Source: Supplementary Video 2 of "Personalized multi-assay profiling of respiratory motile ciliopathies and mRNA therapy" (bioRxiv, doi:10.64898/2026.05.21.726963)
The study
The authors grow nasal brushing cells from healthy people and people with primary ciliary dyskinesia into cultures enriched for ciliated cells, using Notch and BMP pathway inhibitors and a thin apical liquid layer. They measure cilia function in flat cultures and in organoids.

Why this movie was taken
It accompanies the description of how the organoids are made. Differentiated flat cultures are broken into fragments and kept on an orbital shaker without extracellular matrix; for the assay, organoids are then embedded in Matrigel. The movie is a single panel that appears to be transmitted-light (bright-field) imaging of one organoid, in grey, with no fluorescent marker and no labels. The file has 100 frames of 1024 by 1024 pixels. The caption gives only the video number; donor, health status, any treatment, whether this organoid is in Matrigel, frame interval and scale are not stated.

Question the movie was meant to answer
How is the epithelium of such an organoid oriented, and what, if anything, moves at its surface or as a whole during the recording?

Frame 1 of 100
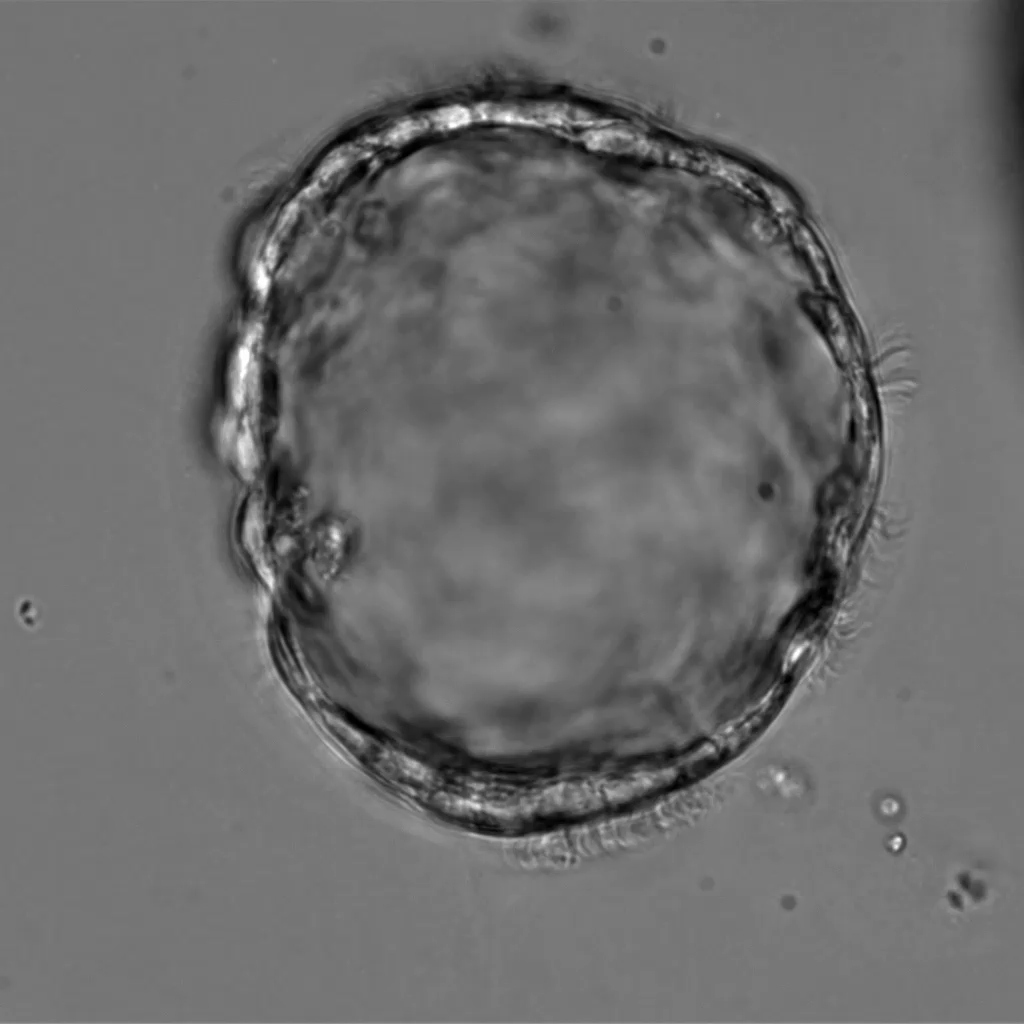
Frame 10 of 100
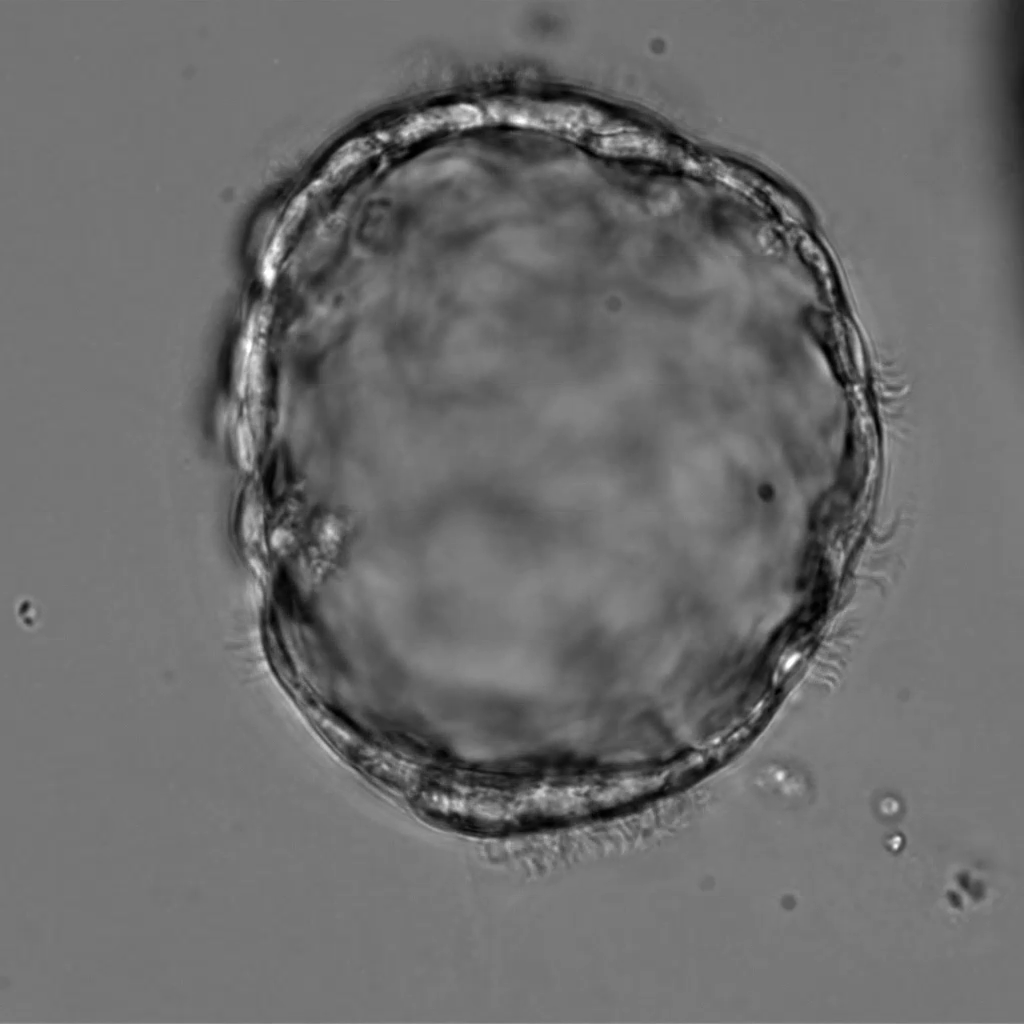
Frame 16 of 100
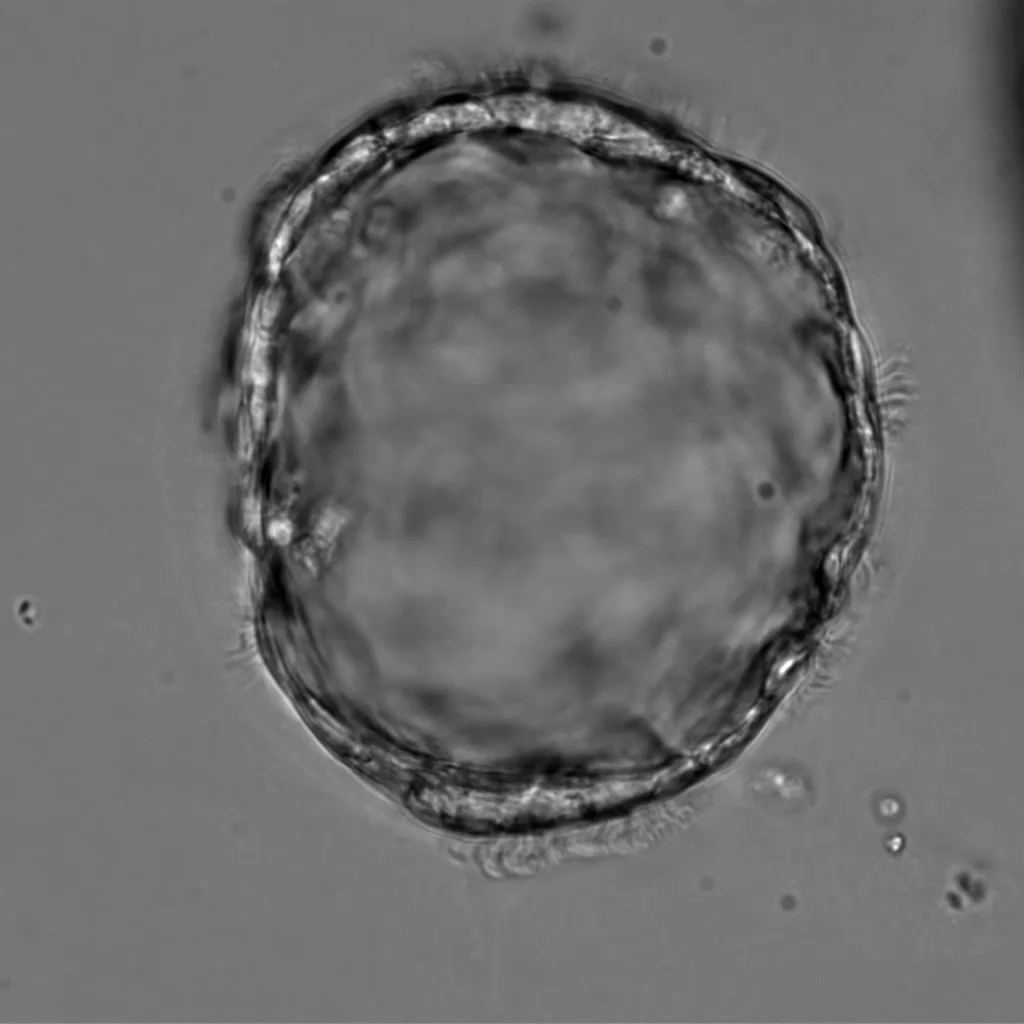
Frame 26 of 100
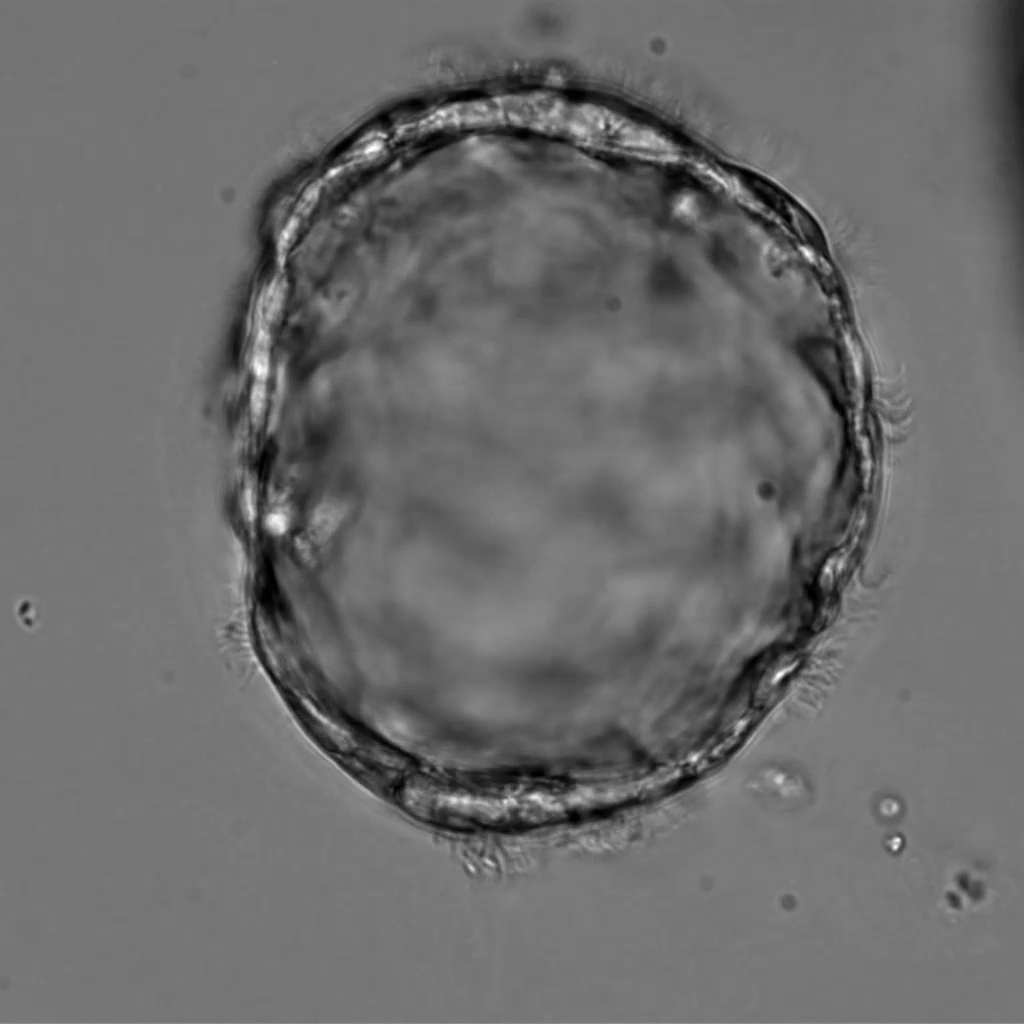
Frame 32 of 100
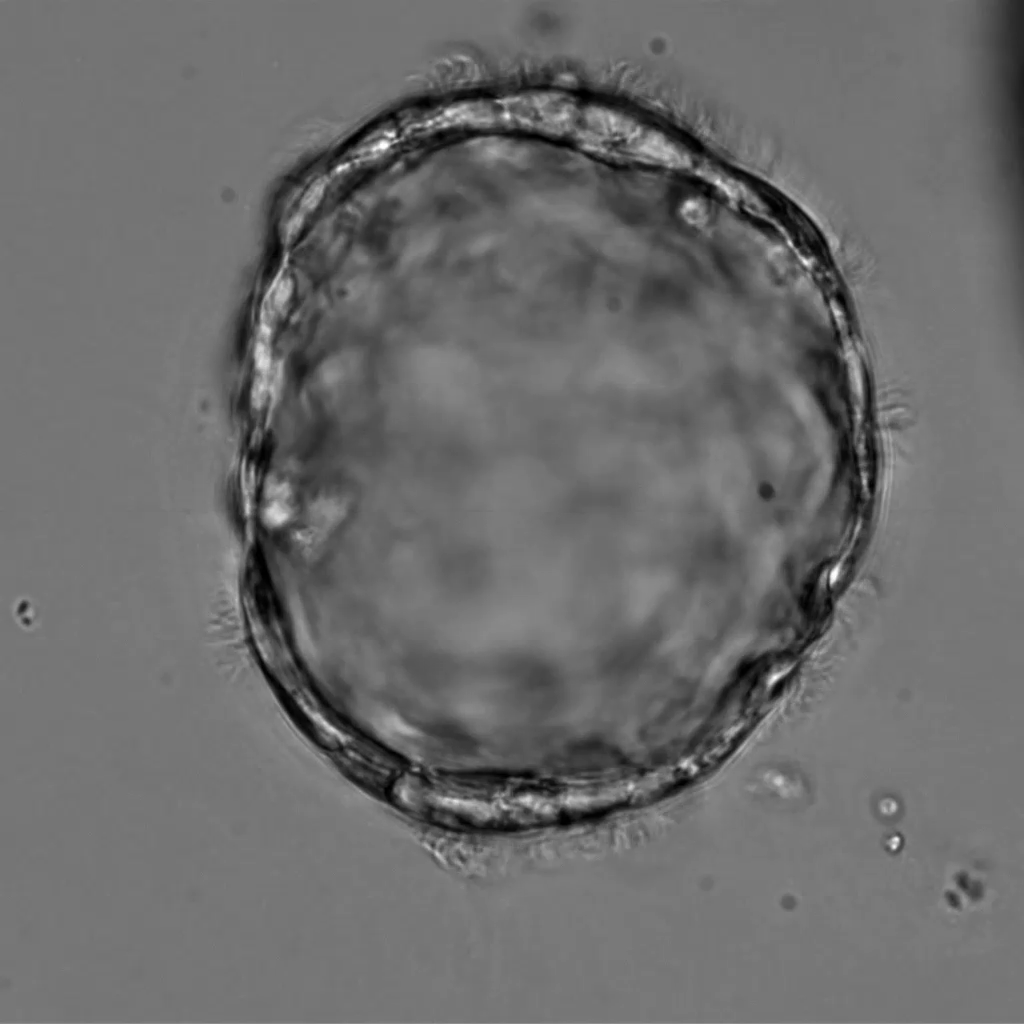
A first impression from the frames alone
The organoid turns in pulses at the ciliary beat period although visible tufts are out of step. Frames: clockwise turning swings between nearly zero (about frames 17 and 33) and about 0.3-0.5 degrees per frame, with pulses 13-19 frames apart; a lower-right tuft repeats its shape about every 16 frames. Tufts sit at different stroke phases in the same frame. Established: at low Reynolds number the shell hardly coasts, so its speed tracks instantaneous net torque. Many independent patches should average to smooth rotation. Inference: either beat phase is partly shared around the shell (through fluid, epithelium, or the rocking of the shell itself feeding back on cilia), or one strong patch outside the focal plane dominates. The background does not predict a pulsed whole-body rotation, which could serve as a readout of coordination in healthy and PCD samples.

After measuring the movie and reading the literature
Nasal organoid turns in beat-by-beat lurches
In one movie, a hollow ball of human nasal cells with cilia on its outside does not turn smoothly but speeds up and slows down about once per cilia beat, perhaps because a limited number of cilia patches, each keeping its own time, add up unevenly.

The movie shows one hollow, thin-walled nasal organoid with cilia on its outer face, turning clockwise. The first reader said it turns in pulses at the beat period. That is correct for this organoid. Rigid motion fitted to wall texture averages 0.229 deg/frame but swings between about zero (frames 17, 33) and 0.48 (frame 9), with six peaks in 99 steps and a spectral peak at 17.7 frames. All 24 wall sectors join in (r 0.62-0.91), and block matching agrees at r = 0.998. Camera jitter is far too fast and is translational; keyframe-like steps every 15 frames leave no consistent mark on the speed.

The cilia beat on the same time scale. In a frame turning with the shell, the clearest tufts have periods near 14, 15.5 and 18-19 frames, and raw crops show stroke shapes recurring. They do not share one clock.

The cause is untested: there is no immotile control, second focal plane or ablation. At low Reynolds number shell speed follows instantaneous torque (established). But independent patches need not average out: in a toy sum, 20 patches whose oscillating torque is 3 times the mean, or 40 at 4 times, give the measured unevenness. That ratio is assumed. Uneven spacing, fading depth and sideways lurching favour such an uneven sum; 10 of 11 tufts show no locking to the shell, and average tuft-to-shell locking is at chance.

Three results go the other way. One of 11 tufts, at 343 deg, is locked to the shell for under three cycles, even after correction (p 0.027 and 0.003). Tuft-to-tuft locking over 48 pairs is above chance by flow (p 0.033), not by tilt (p 0.15). And the test finds only half of truly locked tufts at signal/noise 1. So I put the independent-patch sum at about 0.5, a dominant patch at 0.25 and partial synchrony at 0.2.

The paper reports rotation as percent rotating and mean speed, filmed at one frame per second, too slow to see this. The other two movies cannot test it. Within-beat speed variation is known in models of ciliated swimmers (PMC8187229), and summing of uncorrelated flagella in choanoflagellate colonies (PMC7616083). I found no beat-resolved rotation of an airway organoid in a limited search. This is a new case of a known kind, n = 1. The deciding test is several seconds of high-speed imaging at several planes in many organoids, including immotile ones.

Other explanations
1. One dominant patch or cluster sets the pulses (about 0.25). For: tuft 343 deg locked in frames 1-55 (PLV 0.99, drift -0.01 cycle; family-wise p above), when pulses are strongest. Against: under 3 cycles; pulses continue after it leaves focus; its cilia move the same way as the shell in fast phases (wall-frame r +0.57), not the obvious driving stroke, so it may respond rather than drive.
2. Partial beat synchrony through fluid, tissue or shell rocking (about 0.2), the first reader's main reading. For: tuft 343; flow pair locking p 0.033, though lab-frame flow includes the shell's own speed and so may be biased; tufts at 5-40 deg look in step early. Against: different periods; tilt measure null; coherence in thirds not significant.
3. Vibration, compression or timing artefact (about 0.03). Against: two estimators agree, optical dots are still, no keyframe match; cilia keep moving through shell pauses.
4. Roll out of the focal plane: sector totals range 17-30 deg, so true 3D speed is uncertain; it can coexist with any of the above and does not remove the pulses.

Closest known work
Nearest opened: PMC8187229, simulated spheres with 5-60 cilia. Same: body speed varies within the beat and reverses under synchrony; it cites Chlamydomonas as strongly oscillatory. Differs: simulation, coordinated metachronal waves, mainly swimming speed; about ten phase-lagged cilia already give smooth motion, which speaks against my reading unless phases are irregular. Left as new: a beat-resolved rotation trace of a human airway organoid.
PMC7616083 (opened): choanoflagellate colonies; linear and angular velocity are sums of uncorrelated flagella. Same principle; different organism and longer-time random walks.
PMC10296877 (opened): nasal and bronchial organoids from flat-culture fragments, filmed at about 203 fps for beat frequency; passages read do not report beat-resolved rotation.
Abstracts only: PMC4528573, PMC5070036 (Volvox waves and swirl); PMC5364668 (nasal spheroids); PMC7616087, PMC9940908 (mosaic tissue flow; local synchrony). The rotating apical-out airway organoid paper I recall did not appear in searches and was not read.

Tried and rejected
Camera vibration: real, but fast and vertical. Compression keyframes: not aligned. First optical-flow and debris scripts failed and were redone (then 14, 15, 17). Wall-frame tuft flow is biased by the static background when the shell turns; lab-frame flow and cilia tilt were used, but lab-frame flow contains shell speed. A single chirped tone fits 58% and a two-tone fit 77%, but the two periods (16.4, 17.8) are closer than 99 frames resolve, so neither is used. I first called the 343 deg locking merely best-of-eleven; the corrected test says it is above chance. I first called early coherence slightly above random; against surrogates it is not significant (p 0.13 flow, 0.87 tilt). Right-hand debris rocks sideways at about 17-18 frames: moved fluid or stage motion, not separable because compression freezes the left debris.

